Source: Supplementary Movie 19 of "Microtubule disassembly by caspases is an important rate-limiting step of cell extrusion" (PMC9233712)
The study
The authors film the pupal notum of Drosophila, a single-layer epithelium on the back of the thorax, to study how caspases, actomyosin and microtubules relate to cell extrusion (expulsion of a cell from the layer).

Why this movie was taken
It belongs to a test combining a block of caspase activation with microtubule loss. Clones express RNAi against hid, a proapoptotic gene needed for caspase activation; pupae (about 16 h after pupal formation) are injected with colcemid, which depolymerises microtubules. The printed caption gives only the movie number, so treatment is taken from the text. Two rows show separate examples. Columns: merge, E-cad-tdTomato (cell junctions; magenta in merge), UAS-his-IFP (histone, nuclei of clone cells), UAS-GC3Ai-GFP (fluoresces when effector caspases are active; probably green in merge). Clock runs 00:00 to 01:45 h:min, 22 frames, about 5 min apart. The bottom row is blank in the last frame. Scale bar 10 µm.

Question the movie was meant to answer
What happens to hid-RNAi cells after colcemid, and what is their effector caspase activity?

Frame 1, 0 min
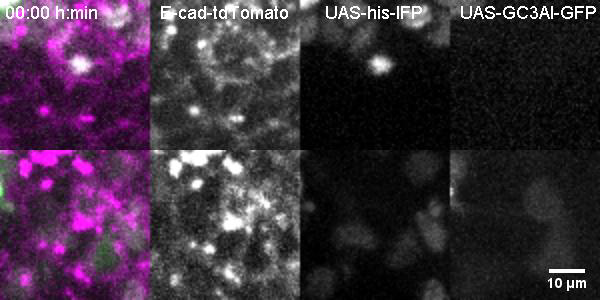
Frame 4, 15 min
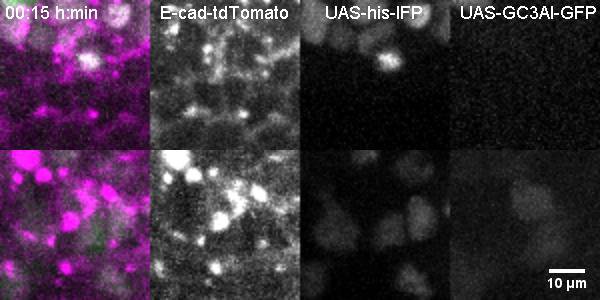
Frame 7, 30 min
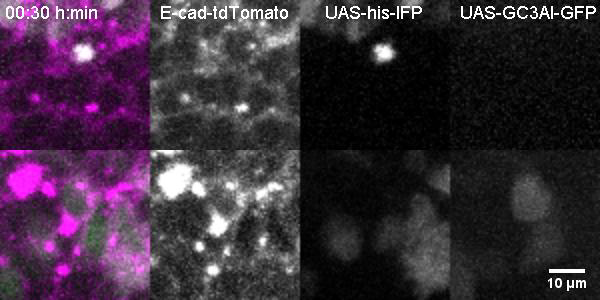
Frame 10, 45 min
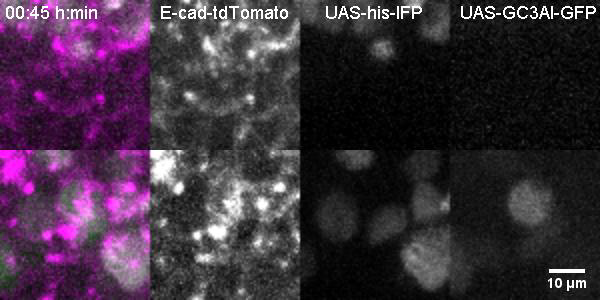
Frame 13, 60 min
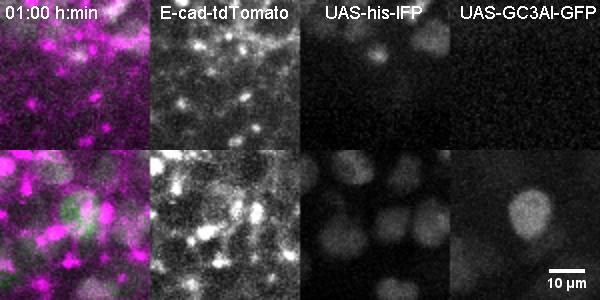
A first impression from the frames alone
The contracting cell's chromatin is already condensed at the start, so this may be exit of a mitotically arrested cell. Seen: a histone mass of about 5 µm, roughly half the width of neighbouring nuclei, is fully compact at 0 min, before measurable contraction, inside an outline larger than its neighbours. It stays compact for about 90 min. Known: colcemid prevents spindle formation and holds cells in mitosis, and mitotic cells round up. Inference: the cell may leave, or merely change shape, because it was held in mitosis, not because interphase microtubules stopped bracing its apex. The off-centre position also leaves pyknosis open. This would change how the microtubule effect is read.

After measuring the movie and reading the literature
Condensed chromatin in one caspase-negative extruding cell
In the one filmed example of a cell leaving the layer without caspase activity after microtubules were destroyed, a tight bright ball of DNA label is there from the first frame, so that cell may have been stuck in division, but no test in the movie can tell this from dying chromatin or a ball belonging to another cell.

No decisive test was possible: this file has no mitotic marker, no z-stack and no frames before injection, and the evidence is one cell.

After colcemid, some hid-RNAi cells leave the pupal notum without effector caspase activity, which the paper takes as evidence that microtubule loss can replace caspases. Movie 19's top row is its filmed caspase-negative case; Fig. 6h shows the same cell without the histone channel.

Seen: from the first frame to 90 min a histone ball of about 5.4 x 4.3 µm, much brighter than neighbouring nuclei and with 0.44 of the area of one measured at the same threshold. It lies inside the authors' cell contour at 0, 25 and 50 min, but mostly outside it at 75 min. Its edge is irregular and two-lobed at 85 min. GC3Ai over it does not rise. The cell begins about 1.5 times the median of seven segmented regions. Condensation precedes filming, so its order relative to contraction is unknown. A compact mass appears in 1 of 1 GC3Ai-negative and 0 of 1 GC3Ai-positive filmed extrusions.

Inferred: mitotic arrest is the likeliest identity, at about even odds. Colcemid had acted for about 1.5 h, and the authors report blocked mitosis and cells enlarged by failed mitosis. An apoptotic nucleus should come with GC3Ai and break up; this stayed whole. Pyknosis without caspases, or a ball from an overlapping cell, is not excluded. Early apoptotic wing-disc nuclei also move apically.

Against: the 75 min position; a depth test with no correlation (Spearman 0.01); the bottom cell without a compact mass, though its own nucleus is not clearly identified; and Fig. 6k, where the enlarged cells are neighbours, not the constricting cell. In Movie 18, 0-1 of 17 marked-clone extrusions had enlarged precursors, but the measure failed its positive control, so it counts neither way.

Untested: that arrest makes the cell leave. Colcemid removes interphase microtubules and blocks mitosis together.

The paper reports mitotic failure in the tissue; in what I read it does not sort its 39 colcemid extrusions by nuclear state. I did not open the supplementary figure pages. Mitosis-linked exit is known in confined MDCK cells and vSrc zebrafish cells. What is new is small: an unremarked compact chromatin mass in one illustrated example. It is a fair control question, not a refutation. Next step: score the histone channel of all 39 extrusions in the original recordings, then compare cells blocked in G2.

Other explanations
1) Pyknosis or caspase-independent death (about 25%). For: small, bright, off-centre. Against: GC3Ai flat, hid knocked down, large contour for about 50 min, no fragmentation in 90 min. Not excluded; GC3Ai reports effector caspases only and its expression in this cell is not independently shown.
2) The ball belongs to a neighbour, an older corpse or another overlapping cell (about 20-25%). For: outside the contour at 75 min; poor contours, admitted in the review file; projection steps near frames 10, 14 and 20. Against: inside at 0, 25 and 50 min.
3) Focus or display artefact on an interphase nucleus: rejected (under 5%), since it differs in size and brightness from nuclei in the same frames.
4) Authors' causal reading, that microtubule loss lets cells collapse without mitosis: remains viable and is favoured by Fig. 6k, where the enlarged mitotically failed cells are neighbours, not the constricting optoDronc/p35 cell; the bottom example also shows no compact mass. For this one top-row cell the chromatin is not interphase-like, if the ball is its own.

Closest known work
Nearest: PMC9233712 (source; opened): same cell and same drug, mitotic failure in the tissue reported. What is left as new is only that the illustrated GC3Ai-negative extrusion contains, or lies over, a compact chromatin mass that is not mentioned in the text I read. PMC4696517 (opened): mitotic MDCK cells escape confinement by rounding force, insensitive to nocodazole, and daughters return; same: mitotic state can push a cell out; differs: culture, temporary. PMC6224566 (opened): vSrc zebrafish cells need mitotic entry to extrude, without full envelope breakdown; differs: oncogene, no arrest drug. PMC6288387 (opened): fly wing-disc cells early in apoptosis move rounded intact nuclei apically before delaminating; supports the dying-cell rival. PMC6855566 (abstract only): MYO5B loss disturbs mitosis and cells delaminate. PMC7677407 (opened): no passage on the terms searched.

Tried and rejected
1) Relative size of marked-clone cells before extrusion, Movie 18 (17 orange dots detected): median 0.89 at 60-100 min before; 1 of 17 at 1.5x or more, 0 of 17 on repeat; white-dot cells 0.98, 17 of 153. Taken at face value this goes against mitotic enlargement. But at 10-15 min before extrusion it gave 1.16 (white 1.14), when cells must be small, so it fails its positive control and counts neither way. The strips show, by eye, no ballooned precursor in the few clear cases (#12, #16), which is weak evidence against generality.
2) Brightness of mass v neighbouring nuclei as a depth test: Spearman 0.01, p=0.96, 19 frames: no support for an apical position.
3) DNA content from summed histone: not usable, saturation and projection.
4) Disappearance at frame 20: coincides with a projection change, ambiguous.
5) Upper-right textured bright nucleus as an in-field mitotic reference: covered by the burnt-in label.
6) Main-movie watershed did not reproduce the early shrinkage in the authors' contours (a check v).

